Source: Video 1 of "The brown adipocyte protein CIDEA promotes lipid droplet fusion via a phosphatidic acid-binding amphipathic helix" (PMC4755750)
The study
Lipid droplets are the organelles in which cells store neutral fat. White adipocytes hold one giant droplet, brown adipocytes many smaller ones. The authors study how droplet size is controlled in brown adipocytes and what CIDEA, a droplet protein found in brown fat, does there, using live imaging, mutant proteins, biophysics, simulations and yeast.

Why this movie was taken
It is the starting description of droplet behaviour in differentiating cells, with no CIDEA introduced from outside. The cells are imBAT, brown adipocytes immortalized with a temperature-sensitive SV40 large T antigen. Pre-adipocytes had 48 h in differentiation cocktail, then 6 h in medium with serum, T3 and insulin, before staining. Single panel, greyscale: the signal is BODIPY 493/503, which stains the neutral lipid of droplets; nothing else is labelled. Each frame is the maximum projection of a confocal Z-stack, one every 2 min, at 37°C. The printed clock runs from 00:00 to 06:58, read as hours:minutes, which fits the 2 min interval. No scale bar is given.

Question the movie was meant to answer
What happens to the number, size and position of lipid droplets over several hours in differentiating brown pre-adipocytes, and how do any changes come about?

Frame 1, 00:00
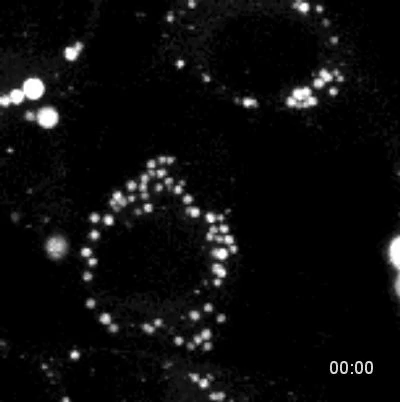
These brown pre-adipocytes are early in building their fat stores. Each droplet has a triglyceride and sterol ester core, stained by BODIPY, inside a phospholipid monolayer carrying proteins such as perilipins. In other work, droplets arise from the endoplasmic reticulum and enlarge by local triglyceride synthesis, by coalescence, or by CIDE-protein-mediated transfer of lipid from a smaller droplet to a larger one in contact; lipolysis shrinks them. Insulin and T3 should favour storage and differentiation. No CIDEA has been added, though differentiation may be switching on the cells' own gene. The movie can separate these routes: synthesis should enlarge droplets without loss of neighbours, coalescence should merge two abruptly, and transfer should drain one gradually as its partner grows.

The central cell holds several dozen small droplets of similar size, arranged around an unstained region that is probably the nucleus. Many are clustered, so partners for exchange are at hand, although the projection can make droplets at different depths seem to touch. The cell above has a similar, sparser ring with a tight cluster. Cells at the sides carry far larger droplets, so differentiation is probably not synchronous. The large, dimmer droplet beside the central ring cannot be assigned to a cell yet.

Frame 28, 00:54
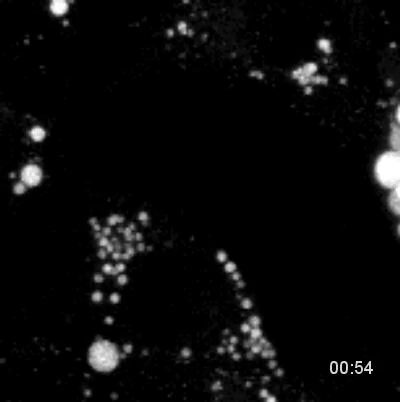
Over this first hour the brown pre-adipocytes mostly rearrange their droplets rather than enlarge them. In the central cell, the ring around the presumed nucleus opens into a dense cluster on one side and a file with a second cluster on the other; the neighbour above gathers its droplets into one tight group. Cell shape change and migration probably contribute, with microtubule motors a possibility, but neither is labelled. The small droplets stay similar in size despite crowding, so contact alone does not bring rapid coalescence.

In the cell at the left, a large droplet keeps a small partner beside it throughout, with no obvious drainage. Above it, another droplet's small companion fades from view by 00:44; this could be lipid transfer, but the companion may simply lie behind it. The large dim droplet now sits along the central cell's edge; its early jump in size and brightness partly reverses, suggesting a change of depth rather than rapid growth.

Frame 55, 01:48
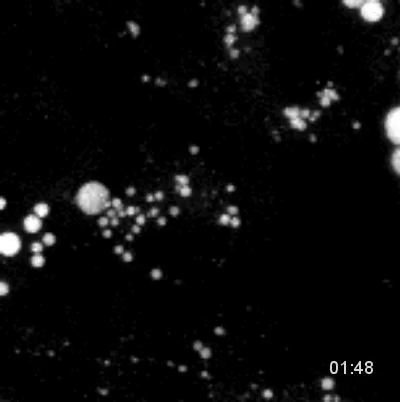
The central brown pre-adipocyte is still moving and reshaping faster than it builds its fat stores. Its two droplet flanks close into a compact ring around the presumed nucleus by 01:30, leaving a second group behind, which may belong to another cell. The ring then opens into a loose, shifting cluster, probably as the cell body travels and carries its droplets along. Fewer small droplets now lie around it, but that separation, cell movement and projection overlap prevent reading this as fusion. Survivors are not clearly larger.

The large dim droplet was separated from the ring at 01:20–01:30, so its earlier position at the cell's edge did not establish ownership. By 01:40 small droplets adjoin it, and they remain distinct at 01:48. If they truly touch, this pair of sizes would suit CIDE-mediated transfer, but no drainage is visible yet.

In the left cell, the large droplet and its small partner overlap at 01:12, resembling coalescence. A similar pair is distinct at 01:30; if it is the same one, the overlap was only projection.

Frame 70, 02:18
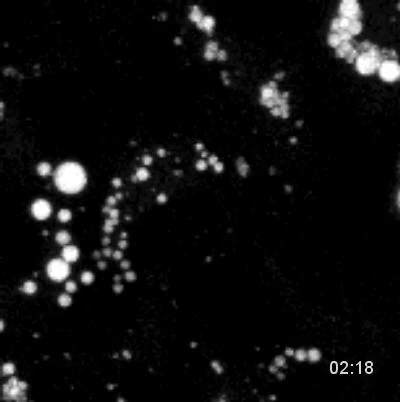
The central brown pre-adipocyte shows its first traceable consolidation of fat while it keeps changing shape. Beside the presumed nucleus, four small droplets of similar size crowd together at 01:46; by 02:00 three are resolved, one clearly the largest. One partner is pressed against that droplet as a side bulge from 02:06 and is unresolved by 02:12, leaving a round survivor about 40% wider than at 01:46. Gradual uptake across a lasting contact would fit CIDE-mediated transfer, although the first loss in this tight group could be overlap or coalescence. Elsewhere the cell draws its small droplets into a narrow file facing the left cell, whose larger droplets spread alongside; the two sets stay distinct, as expected if a plasma membrane separates them.

The formerly dim large droplet brightens by 01:52 with almost no change in diameter, so depth is likelier than lipid gain. The small droplets adjoining it separate by 01:52, which weakens the suggestion of contact. A small companion on its other side is joined to it by faint BODIPY signal for several minutes but does not shrink.

The cell above packs two clusters into one, with individual droplets still resolvable: gathering rather than evident coalescence.

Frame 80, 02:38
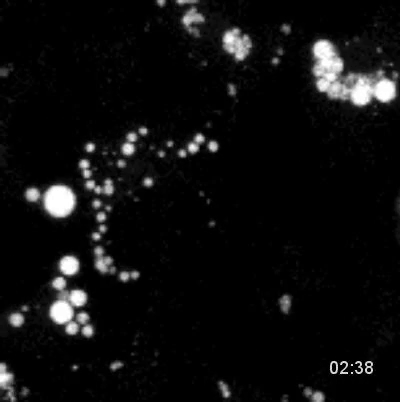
The brown pre-adipocytes are mainly reshaping, while another group in the central cell begins to press together. Near the top of its file, small droplets crowd against a somewhat larger one and share a two-lobed outline from 02:34, not yet distinguishable from simple overlap. The larger droplet formed by 02:12 stays the same size with two separate neighbours close by, so proximity alone does not make it grow. The cell also stretches its file into a thinner, bent chain.

The left cell gathers its droplets into a tighter group. One medium droplet lodged between two larger ones stays bright until 02:34, then dims within one or two frames by 02:36–02:38 as it becomes partly hidden. So sudden a loss, with no measurable growth of either neighbour, suits sinking behind them better than gradual CIDE-mediated drainage, though transfer cannot yet be excluded.

The large droplet and its companion travel as a pair, keeping their spacing and sizes, so association has not brought detectable exchange. Small droplets of the central cell draw up against its other side around 02:28–02:34 and are separate again by 02:38; they probably lie across a cell boundary or at another depth. The cell above keeps a compact cluster of resolvable droplets.

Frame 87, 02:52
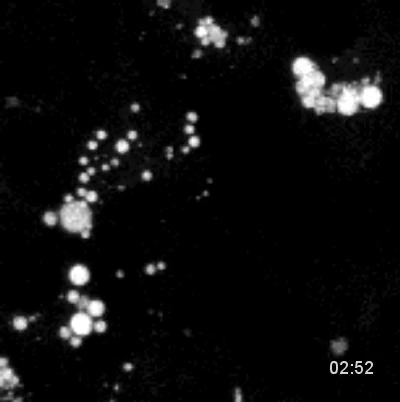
The central brown pre-adipocyte pulls in a long process and completes another small consolidation. The thin chain beside the left cell breaks near its middle at 02:40 and is drawn back toward the main ring within minutes, leaving a pair and a single droplet behind. Tail retraction by actomyosin would suit this speed, though neither membrane nor cytoskeleton is labelled. At the top of the same chain, the crowded droplets are still lobed at 02:40, reduced to one body with a side bump at 02:42, and one round, slightly wider and brighter droplet from 02:44 onward. No partner reappears by 02:52, which favours slow lipid transfer or late coalescence over overlap.

The retracting droplets converge on the large droplet, which dims and looks mottled from 02:42 while keeping its diameter. Lipid loss should shrink it, so a change of depth is likelier, perhaps as the central cell passes over or under it. Some small droplets overlap its edge by 02:52; others may be hidden, so their disappearance does not show fusion.

In the left cell, the small droplets circle their larger neighbours without merging. The proposed donor remains dim but persists without clear further shrinkage, which weakens the case for transfer there.

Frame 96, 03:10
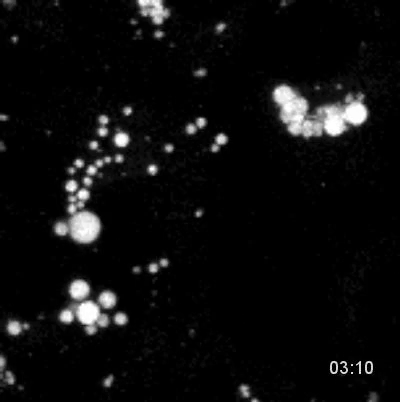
The central brown pre-adipocyte now gives a clear case of one droplet draining into another. The largest droplet of its upper group has a smaller neighbour pressed against it at 02:58; the neighbour is smaller at 03:00, only a bump at 03:02 and gone by 03:04, while the acceptor widens by about 15–20% and stays wider. Loss with matching growth argues against hiding, and shrinkage over several minutes favours lipid transfer, probably CIDE-mediated, over coalescence. Nearby, two small droplets touching at 02:52 form one elongated outline at 02:54 and one round droplet from 02:56; this is quick enough for coalescence or rapid transfer.

The small droplets overlapping the large one at 02:52 slide off, and the file beside it resolves into more of them, so these had been concealed. The large droplet brightens and loses its mottling at constant diameter, strengthening the depth explanation; its companion seems to touch it without shrinking.

In the left cell, droplets swap positions around the two largest with no evident loss; the proposed donor becomes a faint patch beside a bright neighbour, and neither large droplet measurably grows. The right cell shifts steadily toward the central cell with its crowded droplets moving almost as a block.

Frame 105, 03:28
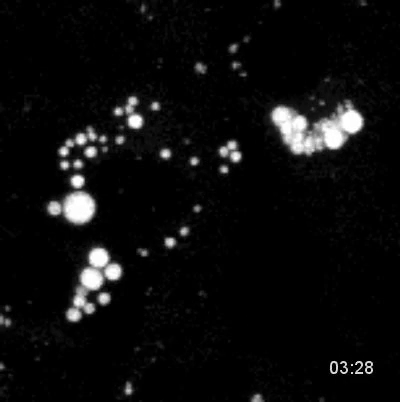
The central brown pre-adipocyte keeps consolidating fat in the file next to the large droplet. A small droplet wedged beside a medium one is only a bump at 03:14 and is gone from 03:16, when that medium droplet is wider; higher in the file, another small partner fades at the flank of its neighbour between 03:12 and 03:18, and the neighbour also widens by roughly a tenth. Both donors were small and in contact, and neither reappears as the file loosens into an arc by 03:28, so slow lipid transfer fits better than hiding. The widened medium droplet then sits against the large droplet from about 03:20 without either changing size, as does the older companion, so not every contact conducts; they may lie in different cells.

The left cell is the contrast. Its droplets bunch tightly around 03:16–03:20, then spread into an elongated group by 03:28, and about eight are still resolved. A dim droplet reappears between the large ones and the trailing small ones; if it is the proposed donor, it was hidden rather than drained.

The large droplet brightens at constant diameter. The right cell's crowded droplets still shift as a block, while the upper cell's cluster leaves the field by migration.

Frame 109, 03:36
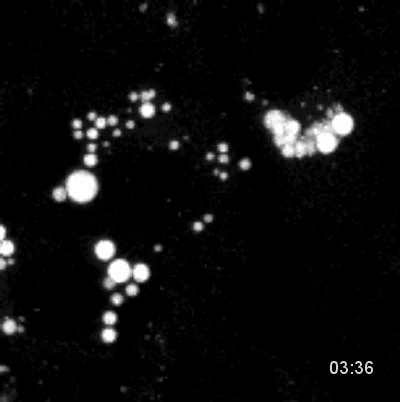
The central brown pre-adipocyte loses another small droplet to a neighbour. In its arc of droplets, two small ones touch at 03:28, one is a bump on the other at 03:30 and only one round droplet remains at 03:32; transfer of so little lipid or coalescence would both fit. In the upper group, three small droplets line up against the largest one, and the outer two share one elongated outline by 03:36, a further candidate. At the far side, three small droplets become two between 03:32 and 03:34 but the neighbouring group gains one, so transport explains that change as well as fusion.

The left cell stretches its droplet group without changing its stock: all eight can be followed as the tail draws into a file and the large ones pivot apart. The dim proposed donor stays against the same large droplet without shrinking, so no lipid visibly drains.

The large droplet advances toward the central file at constant diameter. Its old companion follows while swinging around its flank, which suggests adhesion or confinement in one cytoplasm. The medium droplet that had stayed against it parts by 03:34 and moves with the central cell's file, so that contact was brief or only projected. Another droplet-bearing cell, or cells, enters at the left.

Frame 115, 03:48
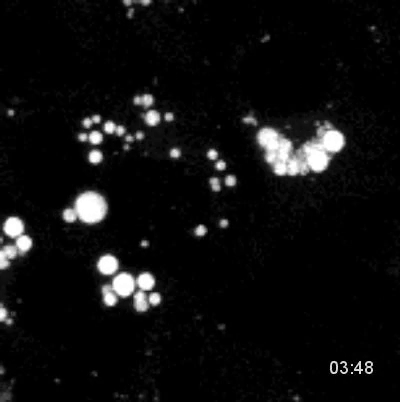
The central brown pre-adipocyte drains one droplet into another in full view. In the group beside the large droplet, a small droplet lying between two medium ones is separate at 03:36, touches the upper one at 03:38, is clearly smaller at 03:40 and is gone by 03:42; the acceptor widens by about 20% and stays so. That reciprocal change favours lipid transfer through a contact, probably CIDE-mediated, over hiding or abrupt coalescence. In the uppermost group, the two droplets sharing an outline at 03:36 become one larger rounded droplet by 03:40–03:42, and a third small droplet then presses against its side to 03:48.

The left cell reels its trailing droplets back in and regroups them without losing any. The quick recoil, mostly complete by 03:38, would fit retraction of a stretched process. Two small droplets overlap at the end, but stacking and fusion cannot yet be told apart. The proposed donor is almost hidden at 03:44 and visible again at 03:48 against the same large droplet, so it has not drained away.

The large droplet reverses direction after about 03:40 and leaves the central cell's file, while its companion stays beside it at unchanged size. Their shared travel supports physical association without detectable transfer.

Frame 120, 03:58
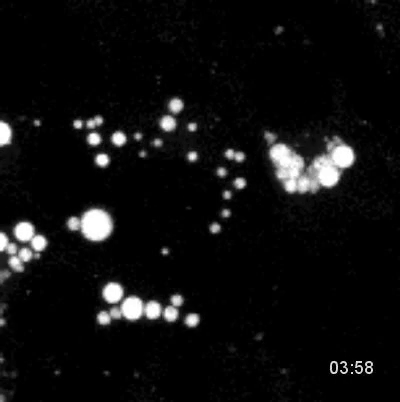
The central brown pre-adipocyte consolidates two more pairs. In its uppermost group, the small droplet pressed against a larger one shrinks to a side bulge at 03:50 and is unresolved from 03:52. In the group beside it, a medium droplet and its smaller neighbour touch by 03:48; the neighbour is visibly reduced by 03:52 and gone by 03:54, while the acceptor's diameter rises by about 15% and stays there through 03:58. Shrinkage over several minutes with growth of the partner fits lipid transfer, probably by the cell's own CIDE proteins; coalescence would normally be abrupt, and hiding would not enlarge the survivor.

The left cell shows why overlap still needs caution. It draws its bunched droplets out into a file, probably by extending a process, and the two small droplets overlapping at 03:48 come apart, so they were stacked, not fused. All eight remain, and the proposed donor stays beside its large neighbour without draining. The central cell's far file also keeps seven droplets, with an overlapping pair separating.

The large droplet and its companion travel together without clear change in size, so association alone still does not produce detectable transfer.

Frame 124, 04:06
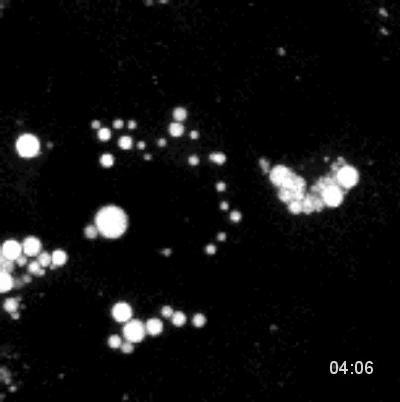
The brown pre-adipocytes keep moving their fat stores around rather than consolidating them. In the left cell, all eight droplets persist. The proposed donor swings with its small neighbour beneath the large droplet, still dim but no smaller, so it probably rolls around that droplet or is tethered to it without draining.

In the central cell, crowded small droplets in the upper group spread apart and stay countable. The partner lost at 03:52 does not reappear, so that possible merger still stands. In the far file, two small droplets close up and form one elongated outline at 04:04–04:06. Surface tension would normally round a fused droplet within seconds, so two overlapping or touching droplets are likelier, perhaps poised for later merger.

The companion rotates around the large droplet and looks dimmer, partly tucked against its edge; the large one does not measurably widen, so depth or overlap remains a sufficient explanation. The cell or cells entering from the left advance toward the centre, carrying a densely packed mixture of large and small droplets.

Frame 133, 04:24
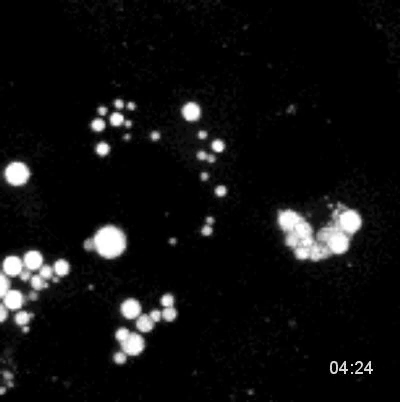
The central brown pre-adipocyte now shows lipid transfer that can be followed between two nearly equal droplets. They touch at the top of its far file by about 04:08, at almost the same diameter; from about 04:12 the upper one shrinks while its partner enlarges, leaving only a bump at 04:20 and one round droplet by 04:22. The survivor's diameter is about 1.3 times the acceptor's, roughly what the combined volume of both predicts, which hiding or a change of depth would not explain. Coalescence would normally merge and round them within seconds, so flow through a persistent contact, driven by the smaller droplet's higher internal pressure, fits better. In cells made to express the related protein Cidec, transfer likewise takes minutes and speeds up toward the end (PMC9989828). The cell's own CIDE proteins are the likely mediators here, though unlabelled.

Lower in the file, the elongated pair of 04:06 also resolves, through a shrinking side bulge at 04:08, into one round droplet by 04:10, again favouring transfer.

The large droplet's companion dims and perhaps narrows, but overlap remains possible. All eight droplets persist in the left cell despite crowding, so contact alone is insufficient.

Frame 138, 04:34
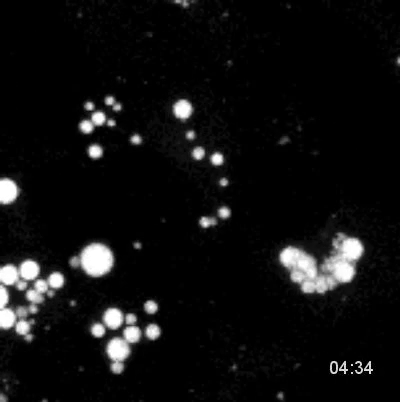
The central brown pre-adipocyte keeps consolidating its fat, and again the smaller droplet of a pair is the one that disappears. In its far file, two small touching droplets stay distinct through 04:28; the smaller is reduced to a bump at 04:30 and gone by 04:32, leaving one rounder, apparently wider droplet. Shrinkage over minutes repeats the 04:24 sequence and again favours flow through a contact, probably mediated by the cell's own CIDE proteins.

In the upper group, a tiny droplet moves to a larger neighbour, meets it by 04:28 and is unresolved from 04:30. This is quicker, so coalescence or rapid transfer of so little lipid would both fit, and overlap is not excluded. The pair at the file's lower end overlaps at 04:32, then shows a dimmer side partner, a further candidate.

The left cell spreads its cluster with all eight droplets intact, and the large droplet's companion persists without clear further shrinkage. Transfer therefore seems to depend on the cell or the contact, not on closeness alone.

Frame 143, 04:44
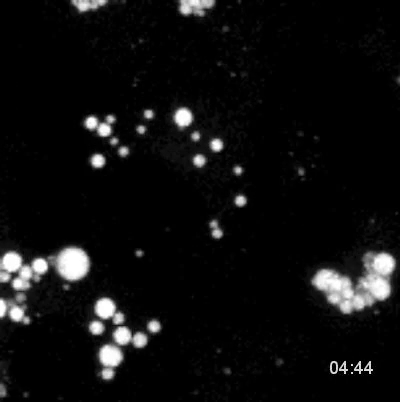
The central brown pre-adipocyte pauses its consolidation: all eight droplets of its upper group and all eight of its far file survive these ten minutes. The dim side partner I flagged at the file's lower end separates into a distinct small droplet by 04:36 and then rides against its neighbour without clear shrinkage, so it was not nearly drained. Two small upper droplets move across toward the file, probably by motor transport or cytoplasmic flow, showing how droplets can change partners.

The large droplet's companion is the new candidate for loss. It fades steadily at the flank and is only a faint smear by 04:44. Because it sits largely beside, not behind, the large droplet, hiding is less sufficient, and slow lipid transfer fits. So little lipid would barely widen the acceptor, but movement out of the imaged depth is still possible.

The left cell keeps all eight droplets, while the right cell migrates away with its packed block intact.

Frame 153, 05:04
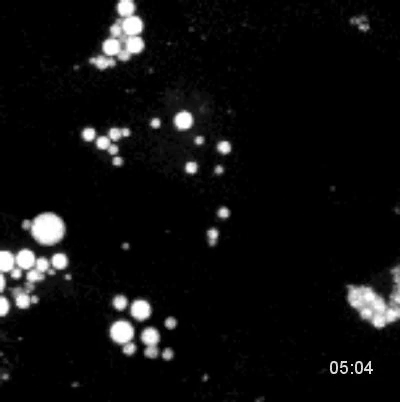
The central brown pre-adipocyte consolidates one more pair of small droplets: in its upper group, two tiny ones meet at 04:54, one is visibly reduced at 04:56, only a faint bump at 04:58 and gone by 05:00, taking the count from eight to seven. Shrinkage over about six minutes favours transfer through the contact, although so small a pair is near the resolution limit and overlap is not fully excluded. Its far file keeps eight, and the lower pair turns around one another, parts at 04:58 and meets again without draining.

The large droplet's companion re-emerges as a distinct droplet from 04:54, so my suggestion at 04:44 that it was draining was wrong; it was hidden or at another depth. The large droplet also passes across a medium droplet of the cell beside it at 04:50–04:54 and separates, both unchanged, probably because they lie in different cells or depths.

The left cell reshuffles all eight droplets without loss. Exchange thus remains selective while migration continues: the right cell leaves, and one with larger droplets enters from above.

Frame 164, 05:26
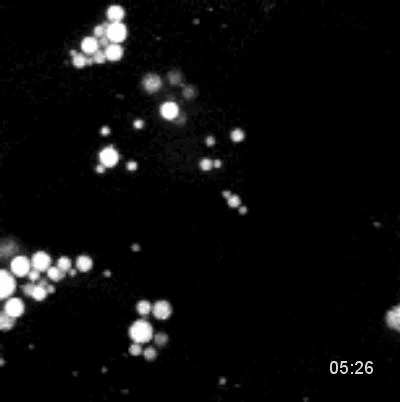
The central brown pre-adipocyte now shows the clearest lipid transfer yet, with several droplets feeding one. In its upper group, the smallest partner is lost into a medium droplet by 05:12. Two others of nearly its own size then shrink at its sides: one is only a bump by 05:22 and gone, or nearly so, by 05:26, while the other remains as a small droplet. The acceptor swells throughout, to a diameter that roughly matches the volume lost. Hiding cannot explain that, and gradual drainage argues against coalescence. As an acceptor grows, its internal pressure falls, so it draws lipid more strongly; endogenous CIDE proteins probably keep the contacts permeable. In the far file, one touching droplet looks smaller by 05:26, a further candidate.

The large droplet and its companion fade within eight minutes without a neighbour swelling, so they probably leave the imaged depth, as dim droplets above the central cell enter it. The left cell's droplets dim too; only six are resolved, but depth prevents calling this transfer.

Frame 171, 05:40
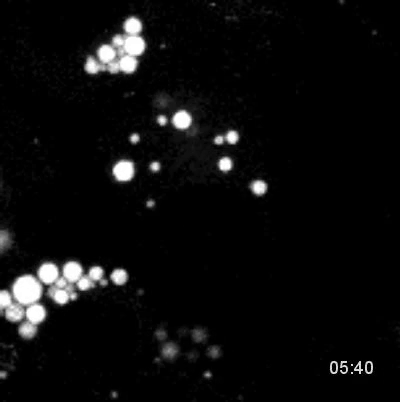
The central brown pre-adipocyte is now consolidating its fat at several contacts at once, always losing the smaller partner. In the upper group, the droplet left beside the main acceptor shrinks to a bump by 05:30 and is gone by 05:36, finishing that cluster's drainage into one droplet. In the far file, a small partner becomes a side bulge at 05:30 and is gone by 05:32. A neighbouring trio collapses stepwise: one partner is lost by about 05:30, while the other persists beyond 05:36 before vanishing by 05:40. The survivor is visibly wider, roughly as their combined volume predicts, which favours lipid transfer over hiding, although brief coalescence could explain the quickest loss. Rising endogenous CIDE activity with differentiation probably contributes.

Isolated droplets survive, so contact is needed; yet the cell entering at the left and the upper cell keep tightly packed droplets, so it is not sufficient. The left cell's droplets fade together without an acceptor growing, supporting a depth change.

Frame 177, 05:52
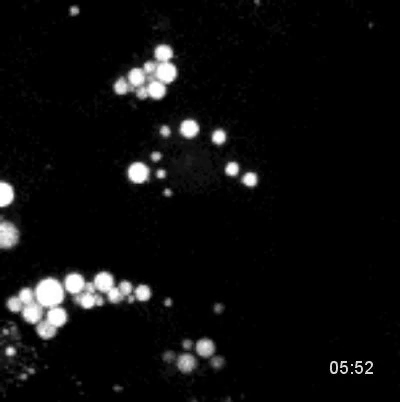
The central brown pre-adipocyte completes one more consolidation, and this time the contact itself can be timed. In its far file, a small droplet is still separate from a medium neighbour at 05:42, meets it by 05:44, is only a shrunken side bump at 05:46 and is gone by 05:48. The survivor stays round and seems slightly wider through 05:52, about what so small a donor would add. The intermediate shrinkage favours lipid transfer, probably CIDE-mediated, over abrupt coalescence, although two-minute sampling leaves brief hiding or late fusion possible.

The cell's other nine droplets persist. One small droplet draws up against the largest around 05:46 and parts undrained, so a brief approach is not enough, if they truly touched.

The left cell's dim group, if I have identified it correctly, brightens again with at least six droplets, supporting the depth change. The upper cell moves toward the central cell with its tight cluster intact, again showing that crowding alone does not cause consolidation.

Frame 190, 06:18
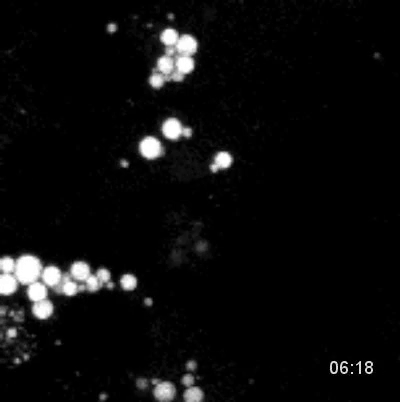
The central brown pre-adipocyte is now draining its medium-sized droplets too, in two pairs at once. A nearly equal pair meets around 06:00; by 06:14 one member is clearly smaller and the other larger, and by 06:18 the donor is a small bead on a swollen, round acceptor. The pair's summed volume stays roughly constant. Alongside it, another medium droplet touches the large upper one around 06:10 and shrinks steadily to a small bead. Both run slowly through lasting contacts, as expected for pressure-driven, probably CIDE-mediated transfer rather than coalescence; small starting size differences would be self-amplifying.

Smaller partners go faster: one meets the upper large droplet by 06:00 and is unresolved by 06:04, while those around the other large droplet dwindle to one free droplet and a faint bump, though overlap is possible there. Nine droplets become about six.

The upper cell and the crowded left-hand cell reshuffle without evident transfer. A droplet hidden beneath a neighbour emerges in the latter, so competence still appears to differ between cells.

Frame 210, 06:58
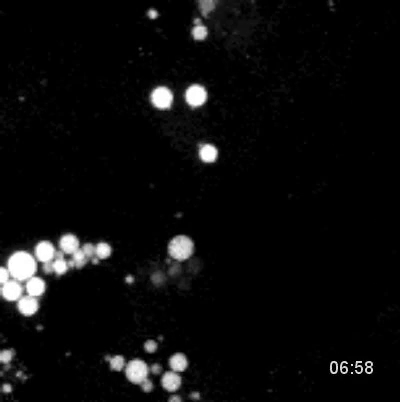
The central brown pre-adipocyte nearly finishes consolidating its fat, ending with three large droplets and at most faint residues. By 06:24 the beads on two of them have dwindled to side bumps. The last free small droplet stays unchanged while isolated, reaches a large droplet after 06:44, is a tiny bump by 06:52 and is barely visible at 06:58. Contact followed by shrinkage again favours lipid transfer, probably mediated by the cell's own CIDE proteins; such small donors would barely widen their acceptors. Some bumps linger for half an hour or more, so the last lipid may drain slowly, perhaps as the contact narrows.

The two largest droplets come close at 06:52 and part undrained: they are nearly equal, giving little pressure difference, and may not have truly touched.

The upper cell leaves with its cluster intact, and the left-hand cell keeps its crowded mixture, so transfer competence still differs between cells. Below the central cell, a dim group with one large droplet brightens, supporting a depth change rather than fat loss.

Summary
These brown pre-adipocytes store neutral lipid in droplets that move with the cell and, in one cell, progressively consolidate. Cells migrate and reshape throughout. The central cell's ring of small, similar droplets became files and loose groups, and its early fall in number cannot be separated from cell separation and overlap. The first traceable consolidation in this cell runs from about 01:46 to 02:12, when a cluster of small droplets leaves one about 40% wider. Clear donor shrinkage with acceptor growth follows at 02:58–03:04 and 03:36–03:42, and between nearly equal droplets at 04:12–04:22. By 05:26 one acceptor had taken up several neighbours, and by 06:18 medium droplets were draining too. About fifteen droplets at 05:04 became three by 06:58. From 06:00 to 06:58 their summed volume, estimated from diameters, stayed within about 10%, so in that last hour lipid was mostly redistributed rather than newly made; earlier totals are less certain because bright droplets saturate the image. Higher internal pressure in the smaller droplet probably drives the flow, and the cell's own CIDE proteins probably make contacts permeable. Neighbouring cells crowded their droplets for hours with little evident transfer.

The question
Partly answered. In the central cell, droplets become fewer and larger, and their arrangement changes from a ring (00:00) to files and scattered groups (02:52, 03:58), then three separate droplets (06:58). Position follows cell reshaping and migration, probably with intracellular transport. Size changes mainly by slow transfer from smaller to larger droplets in contact, over roughly 5–20 minutes, best shown at 02:58–03:04, 03:36–03:42, 04:12–04:22, 05:04–05:26 and 06:00–06:18. Such minutes-long drainage through apposed monolayers is known for the related protein Cidec (PMC9989828). Some quicker losses could be coalescence or overlap. CIDEA's role is not tested here, because no protein is labelled or removed; the companion movie of 3T3-L1 cells given CIDEA, in which many small droplets also become a few large ones, is consistent with it. Early losses, slow lipid synthesis and behaviour across the population remain unresolved, since cells move, maximum projection hides depth, and essentially one cell consolidates.

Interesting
1. Transfer competence seems to differ between cells and contacts. Crowded droplets in the right and left cells persist, while the central cell consolidates repeatedly from about 01:50 onward. This could reflect CIDE expression or activation. Confidence is moderate for the difference, low for its cause. Tag endogenous CIDEA, image its level alongside BODIPY, and knock it down.

2. Some donors linger as small bumps for half an hour or more (06:24–06:58). The contact may narrow, or surface proteins and phospholipid may accumulate as the core empties. This contrasts with Cidec-expressing HeLa cells, where transfer accelerates toward the end (PMC9989828). Confidence is low, because bumps approach the resolution limit. Use higher-resolution imaging with perilipin and monolayer labels, or correlative electron microscopy.

3. A large droplet and its companion travel together from about 02:00 to 05:04 without detectable transfer. Tethering may therefore be separable from permeability. Confidence is low, because both may simply share confined cytoplasm. Test with a membrane marker, three-dimensional tracking, optical tweezers, and photobleaching of fluorescent lipid in one partner.

